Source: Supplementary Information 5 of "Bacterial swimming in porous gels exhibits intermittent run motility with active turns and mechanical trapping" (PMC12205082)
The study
The authors film single cells of the soil bacterium Pseudomonas putida KT2440, a rod about 2 µm long and 1 µm wide with a tuft of flagella at one end, inside semisolid agar (0.25% or 0.3%). They track wild-type cells and two flagellar motor stator mutants (ΔmotAB, ΔmotCD) and compare the tracks with a mathematical model.

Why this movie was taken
It appears to be an example of the phase-contrast recordings used for single-cell tracking. The caption does not give the strain or agar concentration, so these are unsure. There is no fluorescent marker. The red line is not explained; it is presumably the tracked path of one cell. Recordings were made at the edge of the spreading culture, 30 µm above the dish bottom, with a 20x objective at 20 frames per second. Single panel; the printed clock runs from 0.00 to 13.25 s. Scale bar 10 µm.

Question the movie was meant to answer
How does a single bacterium move through the agar over time, in speed and in direction?

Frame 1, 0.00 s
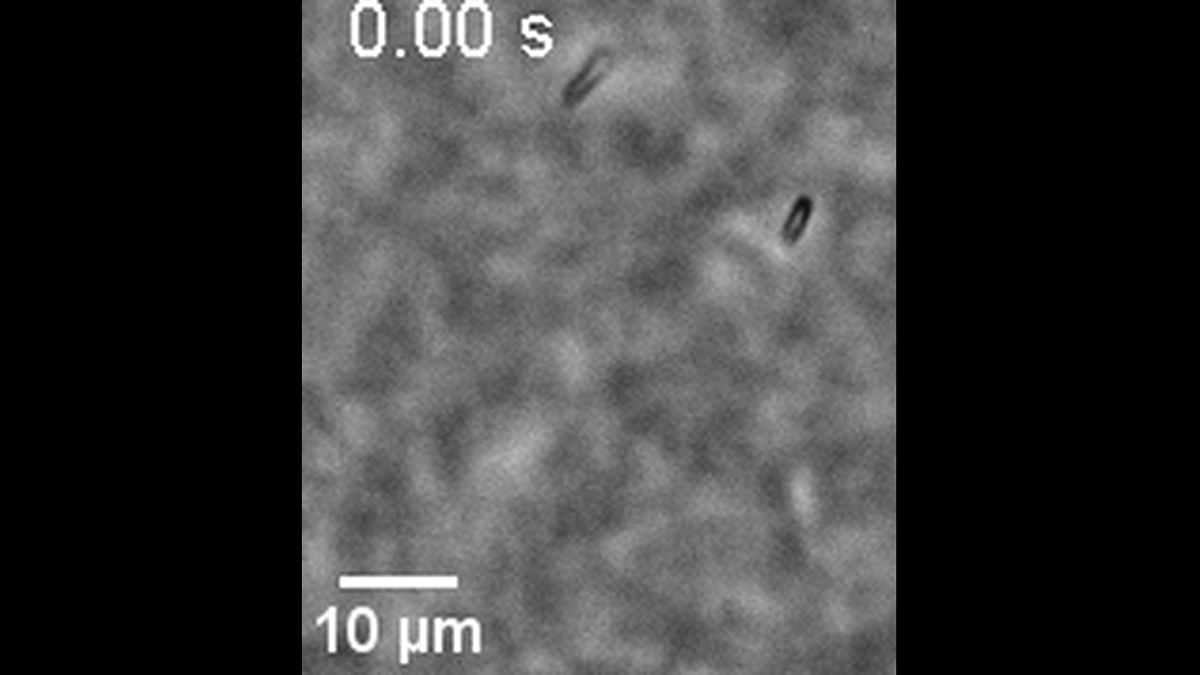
Pseudomonas putida swims with a tuft of flagella at one pole, each a helical filament spun by a rotary motor whose stators, MotAB and MotCD, let ions flow down the membrane gradient and turn that flow into torque. From work in liquid, the tuft can push the cell, pull it, or wrap around the body and drive it like a screw; switching between pushing and the other two modes reverses the cell, whereas going from pulling to wrapped does not (PMC5711944). Semisolid agar adds a water-filled polymer mesh with pores that can pass, deflect or hold a rod this size. Progress should therefore depend on both motor behaviour and the gel, and following one cell tests how runs, stops and turns combine.

At the start, two rod-shaped cells lie in or near the focal plane, well separated, so neighbours are unlikely to obstruct each other. Both look longer than the nominal 2 µm, roughly 5 to 6 µm including their phase-contrast edges; they may be elongating before division. The paler oval below them is probably a cell out of focus, a reminder that cells can leave this plane. The mottled surroundings are probably uneven gel, but neither pores nor flagella are resolved. No track is drawn yet, and one frame cannot tell a swimming cell from a trapped one.

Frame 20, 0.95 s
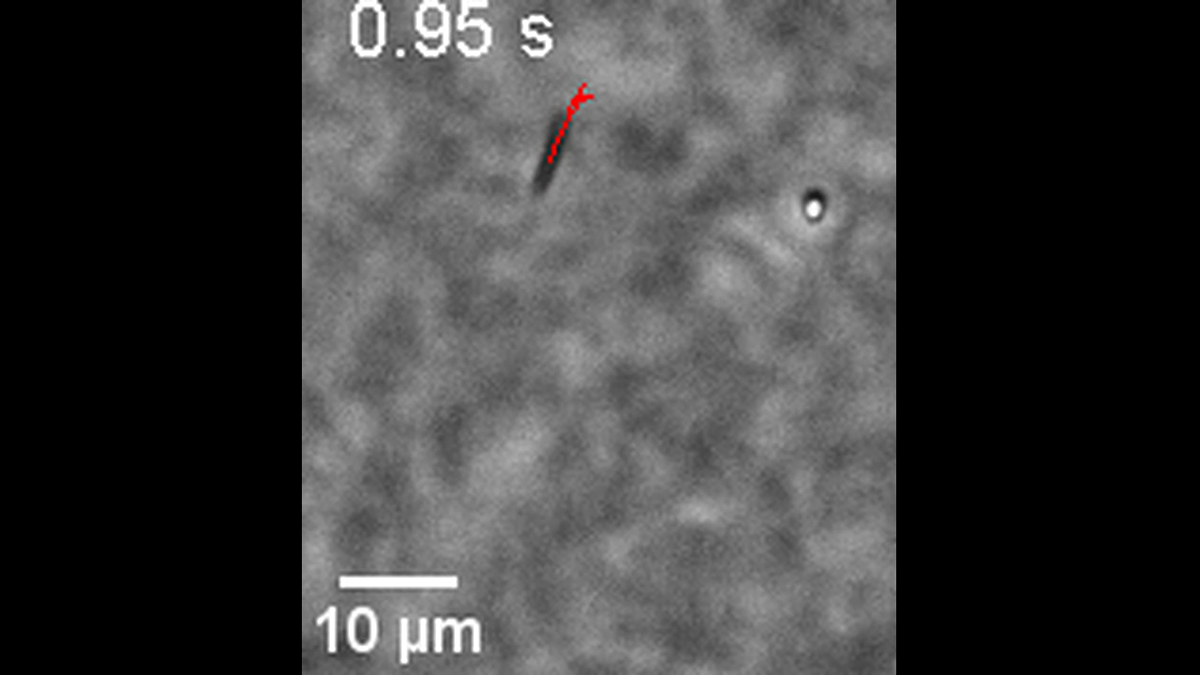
The tracked cell spends most of this second confined to a small region, then breaks out. It advances about 3 µm, backs up with the same body axis, swings its body by a few tens of degrees, and advances again. In the last 0.15 s it runs about 4 µm along its long axis, averaging just under 30 µm/s, so the motors deliver strong thrust once the way is clear. The backing up suggests a switch in motor rotation, with pivoting perhaps helping the rod line up with an opening. Elastic recoil of the gel could contribute, and the flagella are unresolved.

The neighbour stays within about 2 µm but tips until seen nearly end-on, partly tips back, then stands up again. It is probably active but trapped, perhaps held at one pole.

The tracked rod now spans about 7 µm, slightly more than at the start, when its rear end was blurred and probably tilted out of focus; it may be a cell close to dividing.

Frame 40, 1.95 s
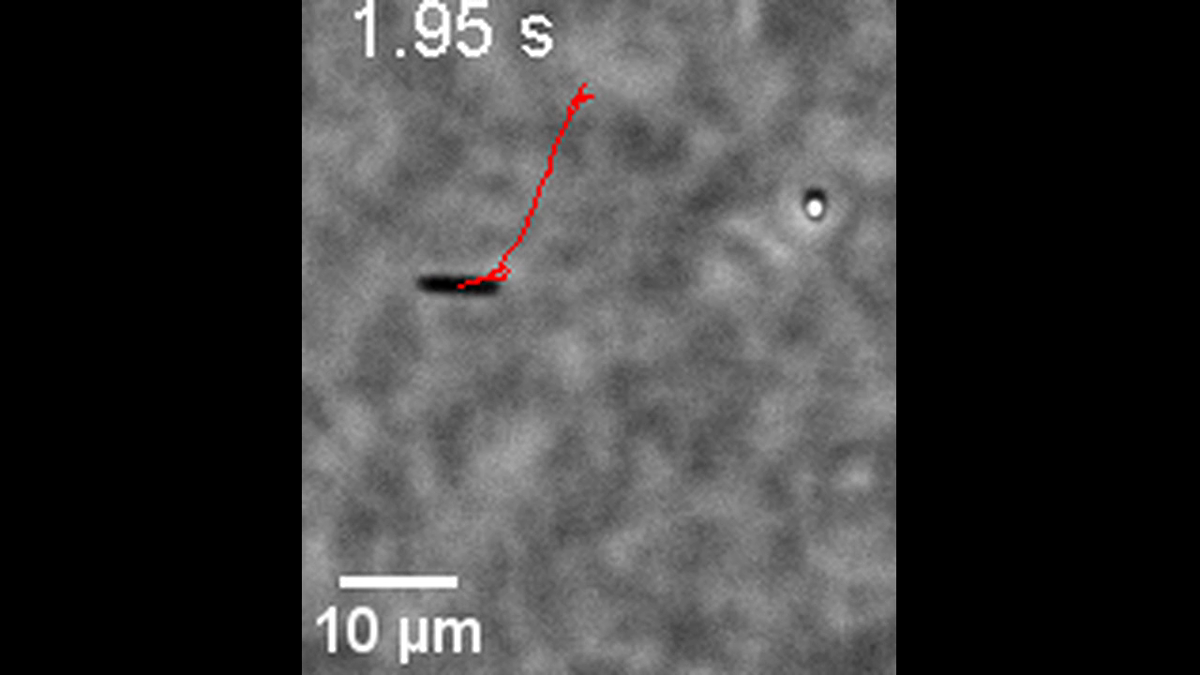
The tracked cell makes its first long run, about 12 µm, then turns in two different ways. It almost stalls at first, gaining only about 1 µm in 0.15 s, so the earlier burst did not carry it straight into open gel. It then accelerates to roughly 20 to 30 µm/s. Still moving forward, it veers by some 40°, probably steered by the pore wall or by obstacles too fine to resolve. Its brief shortening beforehand suggests that the rod also tilts in depth.

The run slows and the cell backs up about 2.5 µm, with its body swinging toward a new axis. It then drives off again at over 20 µm/s with the same pole leading. This repeats the earlier reverse-and-pivot pattern, which fits a double switch of motor rotation that frees the cell and re-aims it, though gel recoil may help.

The neighbour stays end-on without moving, as expected if it is trapped, but its motors could still be turning.

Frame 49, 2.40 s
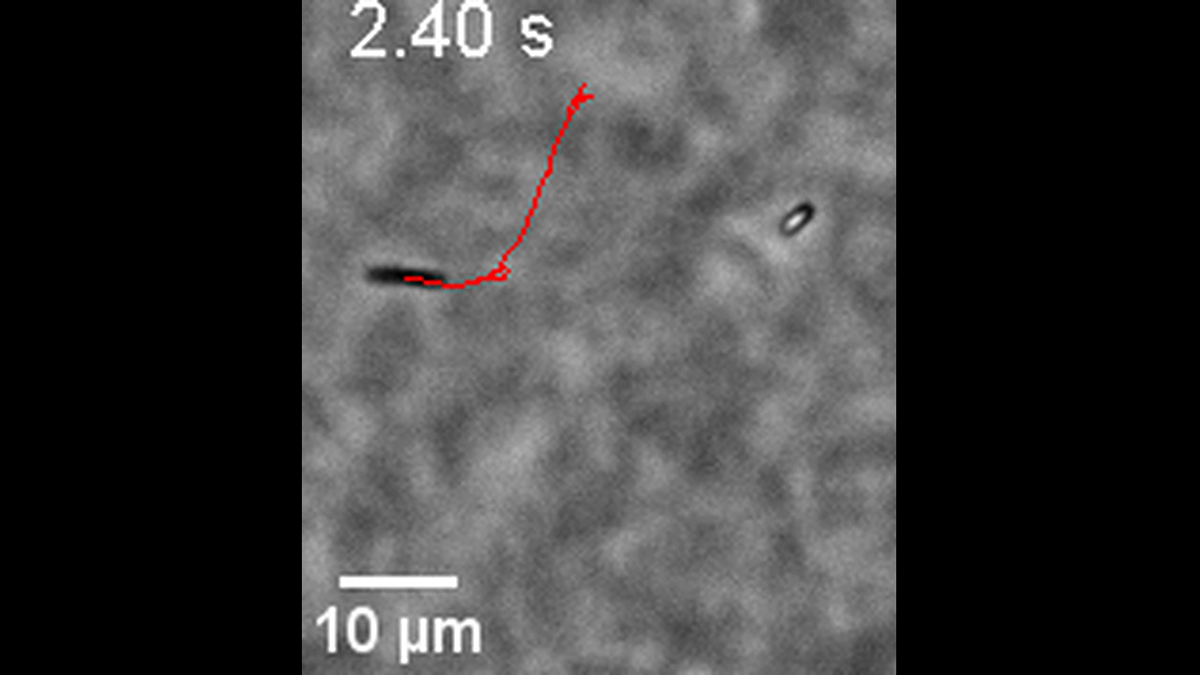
The tracked cell's second burst ends after about 4 µm, and it spends the rest of the interval caught again. It keeps 20 to 30 µm/s until 2.10 s while its heading curves by roughly 25°. Its body is visibly bent at 2.00 s and straight again by 2.10 s. A rod passing a gel obstacle probably flexed there, perhaps at a developing division site, which would fit its 7 µm length.

From 2.10 s the cell shifts back and forth by less than 1 µm while its body rocks about 10°. An abrupt stop from full speed fits the leading pole meeting a constriction better than gradual loss of thrust. The rocking suggests the motors still work against the gel; the roughly 0.7 µm retreat could be a brief reversal or elastic recoil.

The neighbour, end-on until about 2.25 s, tips over and its centre shifts about 2 µm while one end stays near its old position. That supports an active cell held at or near one pole.

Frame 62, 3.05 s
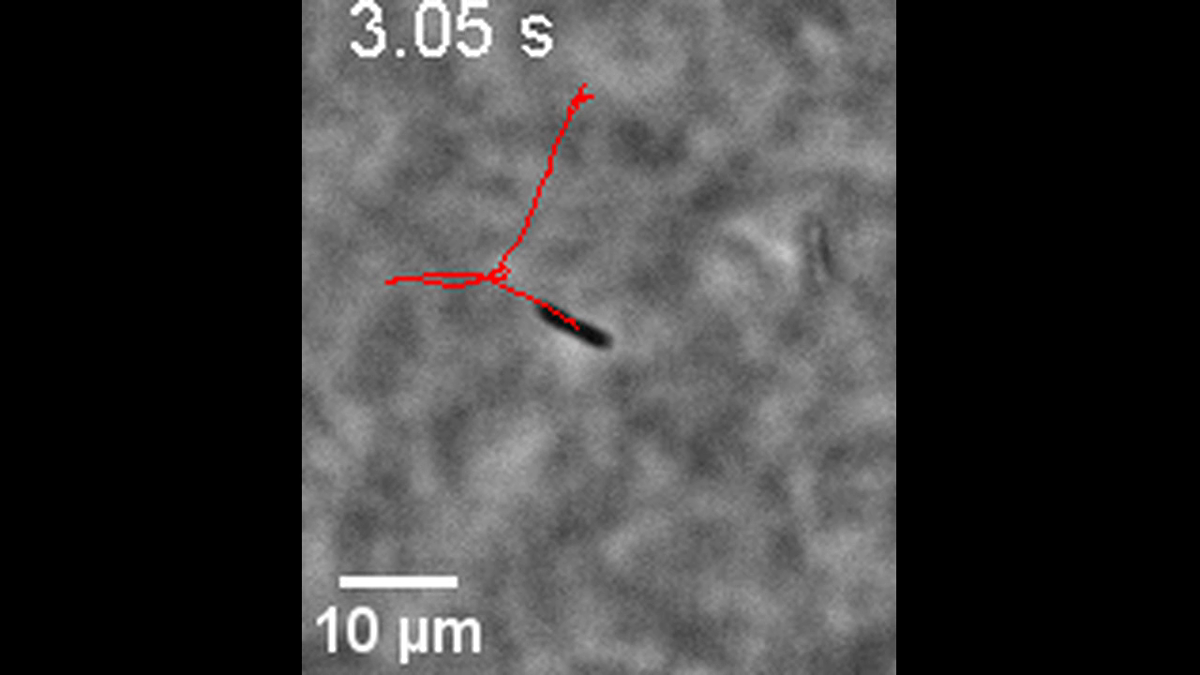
The tracked cell escapes its trap by a full reversal, and the pole that trailed now leads. Still rocking, it creeps nearly 2 µm further forward by roughly 2.55 s, then backs out along its long axis without turning its body around. It returns within about 1 µm of its entry path for 9 µm, far more than gel recoil could explain, so a switch in motor rotation is very likely. That strengthens the same reading of the smaller retreats.

At the earlier turning point the cell does not retrace its first run. It takes a third direction, its body tilting about 25°, so the site is probably a junction of passages. The backward run averages about 40 µm/s, but it is uneven: along the path the cell had already opened it reaches about 60 µm/s at 2.60–2.75 s, and it drops to about 25 µm/s in the new direction. The earlier forward bursts were slower. A different flagellar mode, such as pushing after wrapped swimming, could explain the fast part, but so could the open path. The cell nearly halts by 3.00–3.05 s, probably caught again.

The neighbour goes end-on, then lies down by 2.60 s, out of focus, and stays there.

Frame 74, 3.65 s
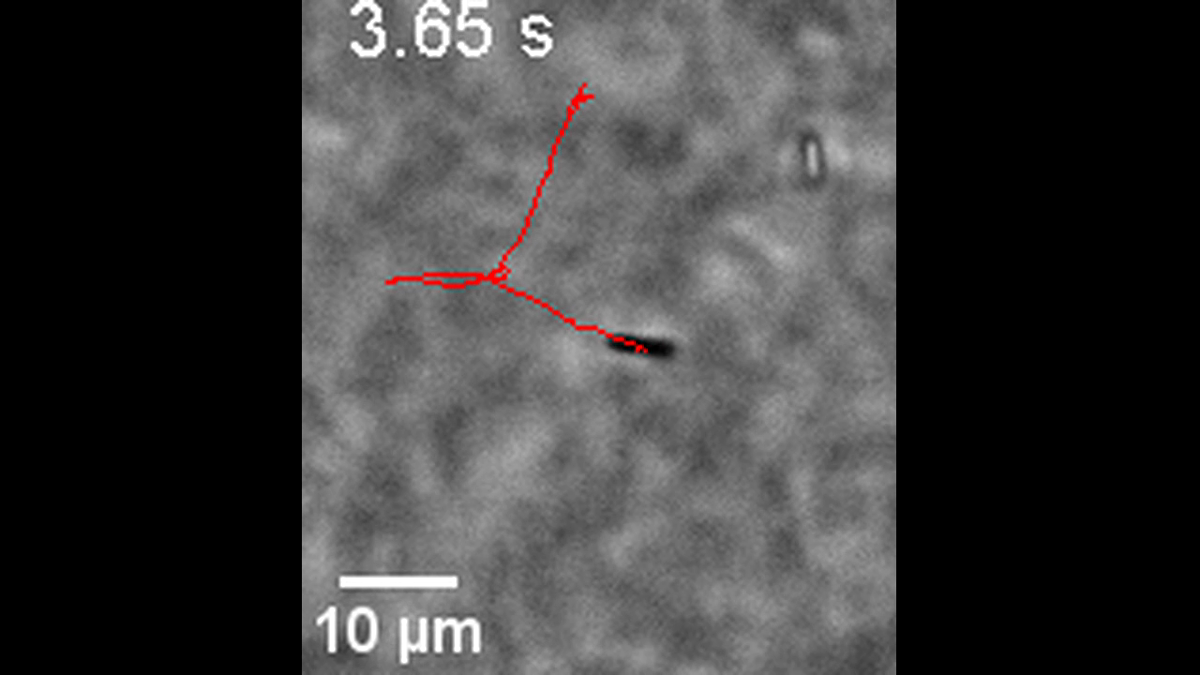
The tracked cell frees itself from this trap without any visible reversal. It stays put until about 3.15 s, then its body swings roughly 10° one way and about 15° back. With the same pole leading, it advances some 4 µm by 3.45 s, at about 15 to 30 µm/s. The sustained forward thrust probably kept working the front end against the gel until it found an opening, so escape need not require a motor switch, although a very brief one could be missed. The cell then nearly halts, yet its body turns another 10 to 15°, as if the front were deflected by a new obstacle.

The neighbour was only temporarily trapped: it shoots about 8 µm along its long axis, some 6 to 7 µm of it in the 0.1 s to 3.20 s, or roughly 65 µm/s, and is almost still again by 3.35 s. Its motors were therefore probably functional. Its later contrast change without lateral travel suggests a shift in depth or tilt. Both cells now show the same alternation of fast runs and holds, which fits a gel with open passages separated by constrictions.

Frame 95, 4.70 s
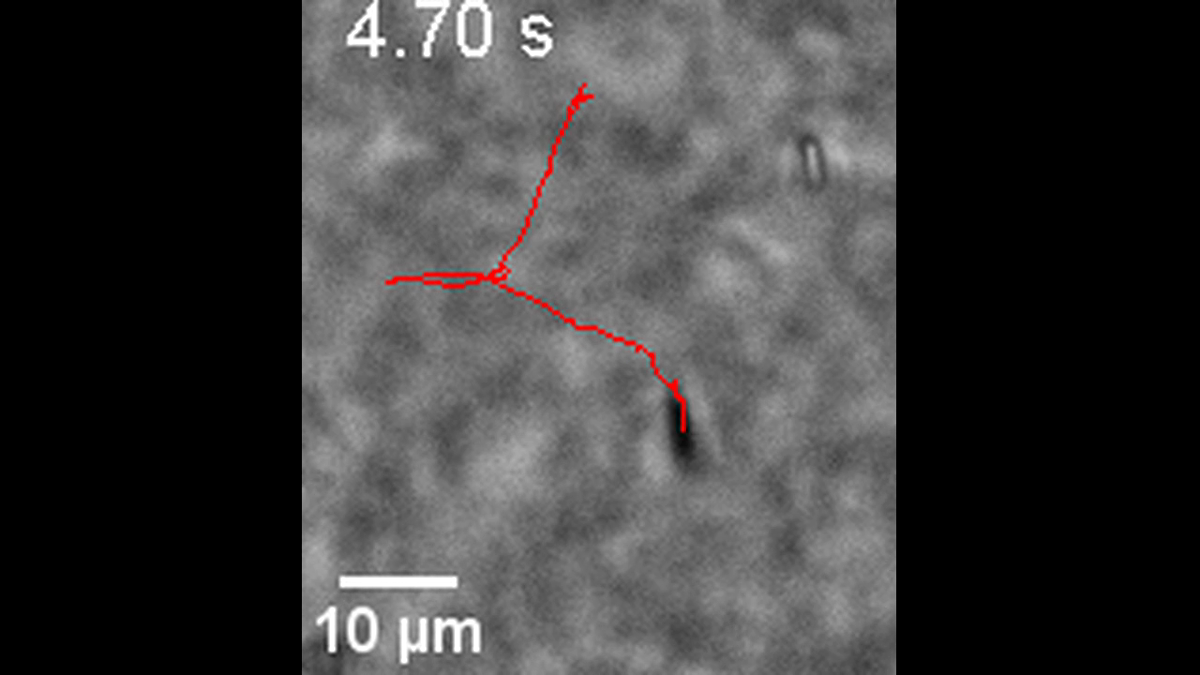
The tracked cell rounds a tight corner without any visible reversal: the same pole leads as its heading swings by about 75°. The body pivots roughly 20–30° by 3.80 s while its centre moves under 1 µm, with the front end swinging further than the rear, then advances nearly 3 µm in 0.1 s. From 3.90 s it is held for about half a second, rocking by 10° or so. It then gains 1 µm and turns a little further, stops again, and finally jumps about 3 µm between 4.65 and 4.70 s, at roughly 60 µm/s.

Brownian rotation of so long a rod would probably give only a few degrees in 0.15 s, so the pivot more likely comes from continued flagellar thrust against an obstacle that deflects the front. A brief change of flagellar mode could also contribute. Net progress is only about 8 µm/s, because most of the second is spent in holds and the cell crosses the corner in two short, fast steps. The blurred front at the end suggests that it is tilting in depth.

The neighbour stays nearly in place, apparently caught again.

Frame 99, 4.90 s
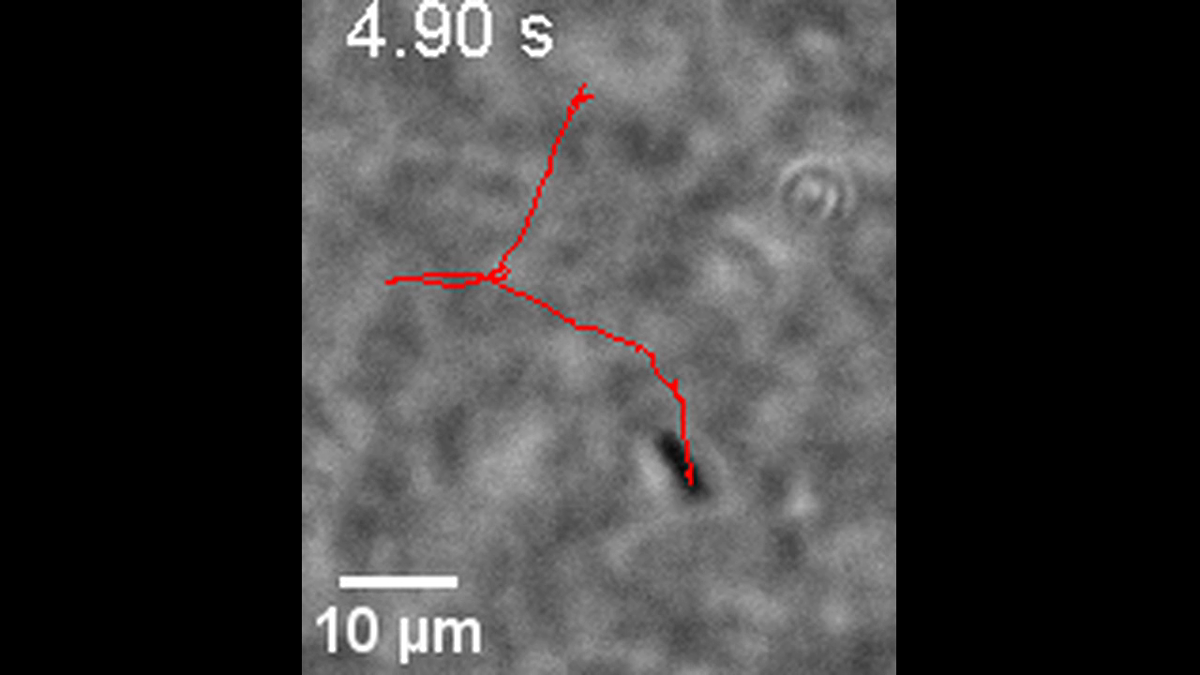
The tracked cell completes a very fast forward burst, then is caught again almost at once. Between 4.70 and 4.75 s it advances another 3 µm with the same pole leading, as fast as in the step just before, so it holds about 60 µm/s for 0.1 s and some 6 µm. That equals the fastest part of its earlier backward run. Release of a gel strand bent by the pushing cell might have started the burst, but recoil should fade, so full flagellar thrust in an open passage fits two equal steps better. It gains roughly 1 µm more by 4.80 s, then stops.

The body keeps rotating, by about 20–25° in total. In the last 0.1 s the rear swings more than the front and the cell slips back about 1 µm. The front is probably caught at an obstacle while the motors still work, although elastic recoil or the start of a reversal would look similar.

The neighbour shifts 2–3 µm and becomes a set of rings, so it has probably tipped end-on and moved out of focus, perhaps escaping in depth.

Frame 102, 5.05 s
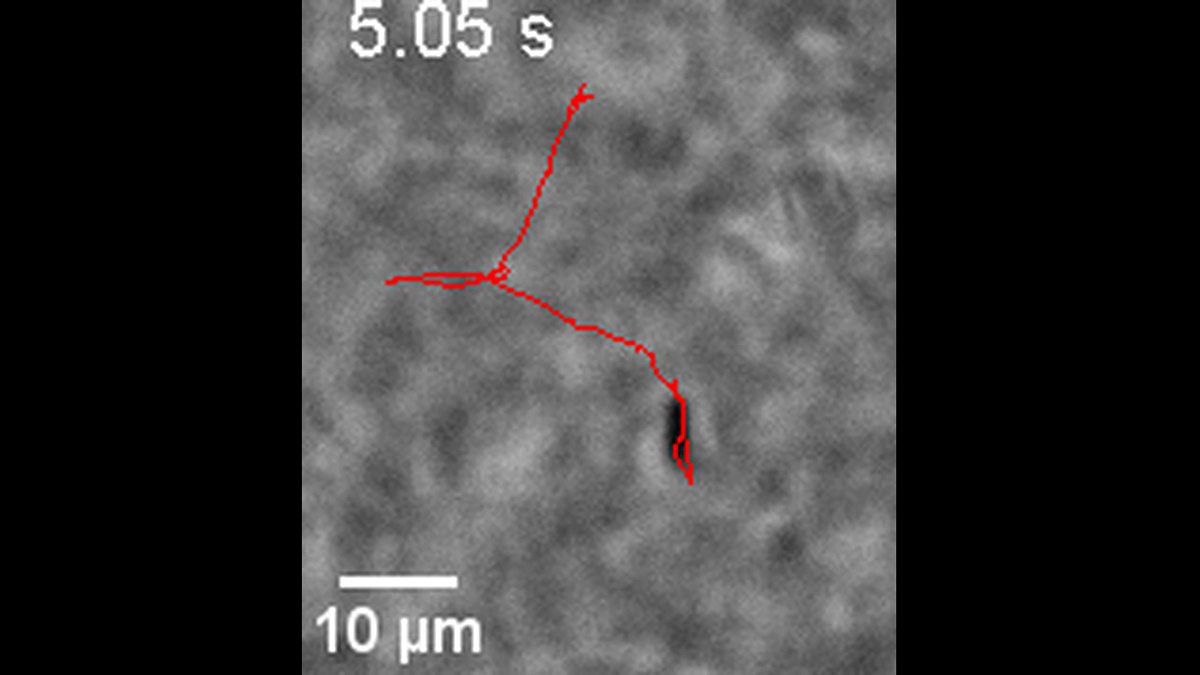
The tracked cell abandons the passage by reversing, so the 1 µm slip seen by 4.90 s was probably the start of a motor switch. It backs out about 3 µm with the formerly trailing pole in front, speeding up from roughly 15 to nearly 30 µm/s between frames. Recoil of a bent gel strand should be fastest at release and then fade, so this acceleration fits flagella building up thrust in the new direction better, though recoil could have helped at the start.

The body keeps its heading for the first 0.05 s, then swings back by about 30°, largely undoing the rotation from the previous interval and realigning with its entry path. The passage walls probably guide the rod as it withdraws, without any need for active steering.

The neighbour's rings give way to faint, broad stripes by 5.05 s. It has probably tilted or moved further out of focus, which fits movement in depth, but escape cannot be confirmed.

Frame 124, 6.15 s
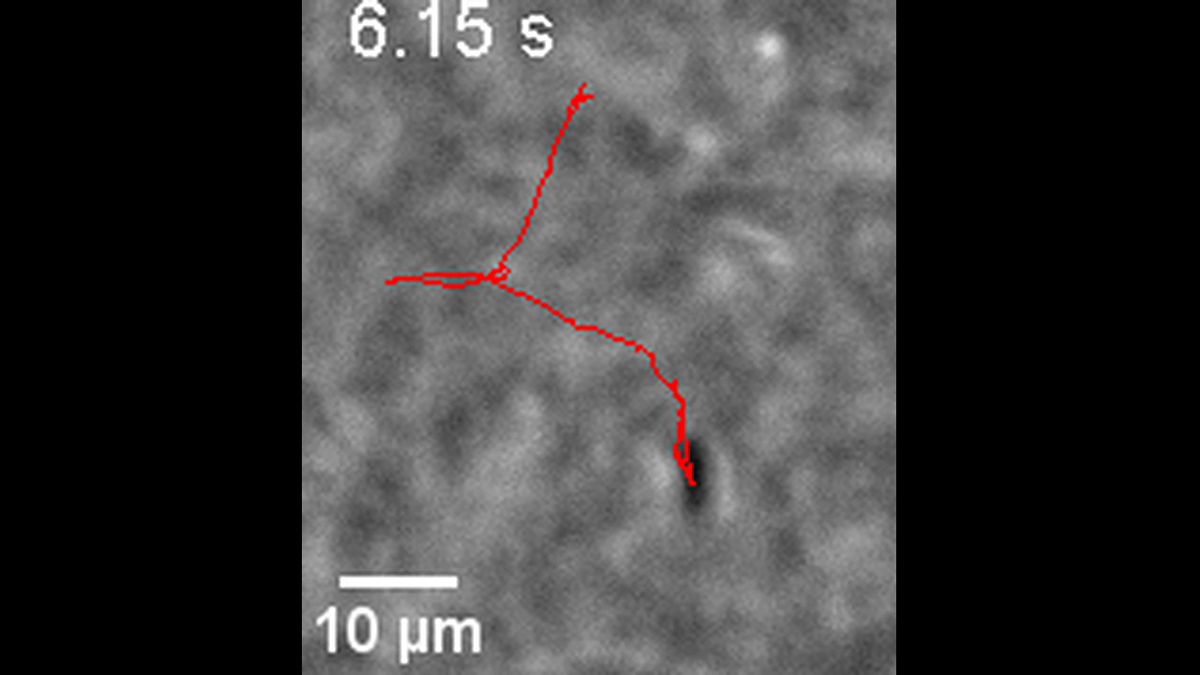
The tracked cell reverses twice in the same passage and ends up back where it was blocked. Its retreat continues for only another 2 µm, then stops by 5.25 s with the leading pole at the tight corner it rounded earlier. That bend was passable forwards but probably caught the rod in reverse. The cell stays there until at least 5.95 s, shifting by less than about 1 µm and rocking slightly.

It then drives forward about 5 µm by 6.15 s in two quick steps, at roughly 45 and 60 µm/s, with a pause of 0.1 s between them. The body has not turned around, so the original front pole leads again; a second switch in motor rotation is the likeliest cause. A reversal therefore frees a cell without guaranteeing a new route. The cell now lies within a fraction of a micrometre of its earlier turning point, but looks wider and blurrier, so it may have entered at a different depth or tilt.

The neighbour has not left. Still out of focus, it moves 2 to 3 µm by 5.20 s, is held with its stripes oblique until 6.05 s, then swims about 6 µm in 0.1 s. Two bright spots nearby are probably other defocused cells.

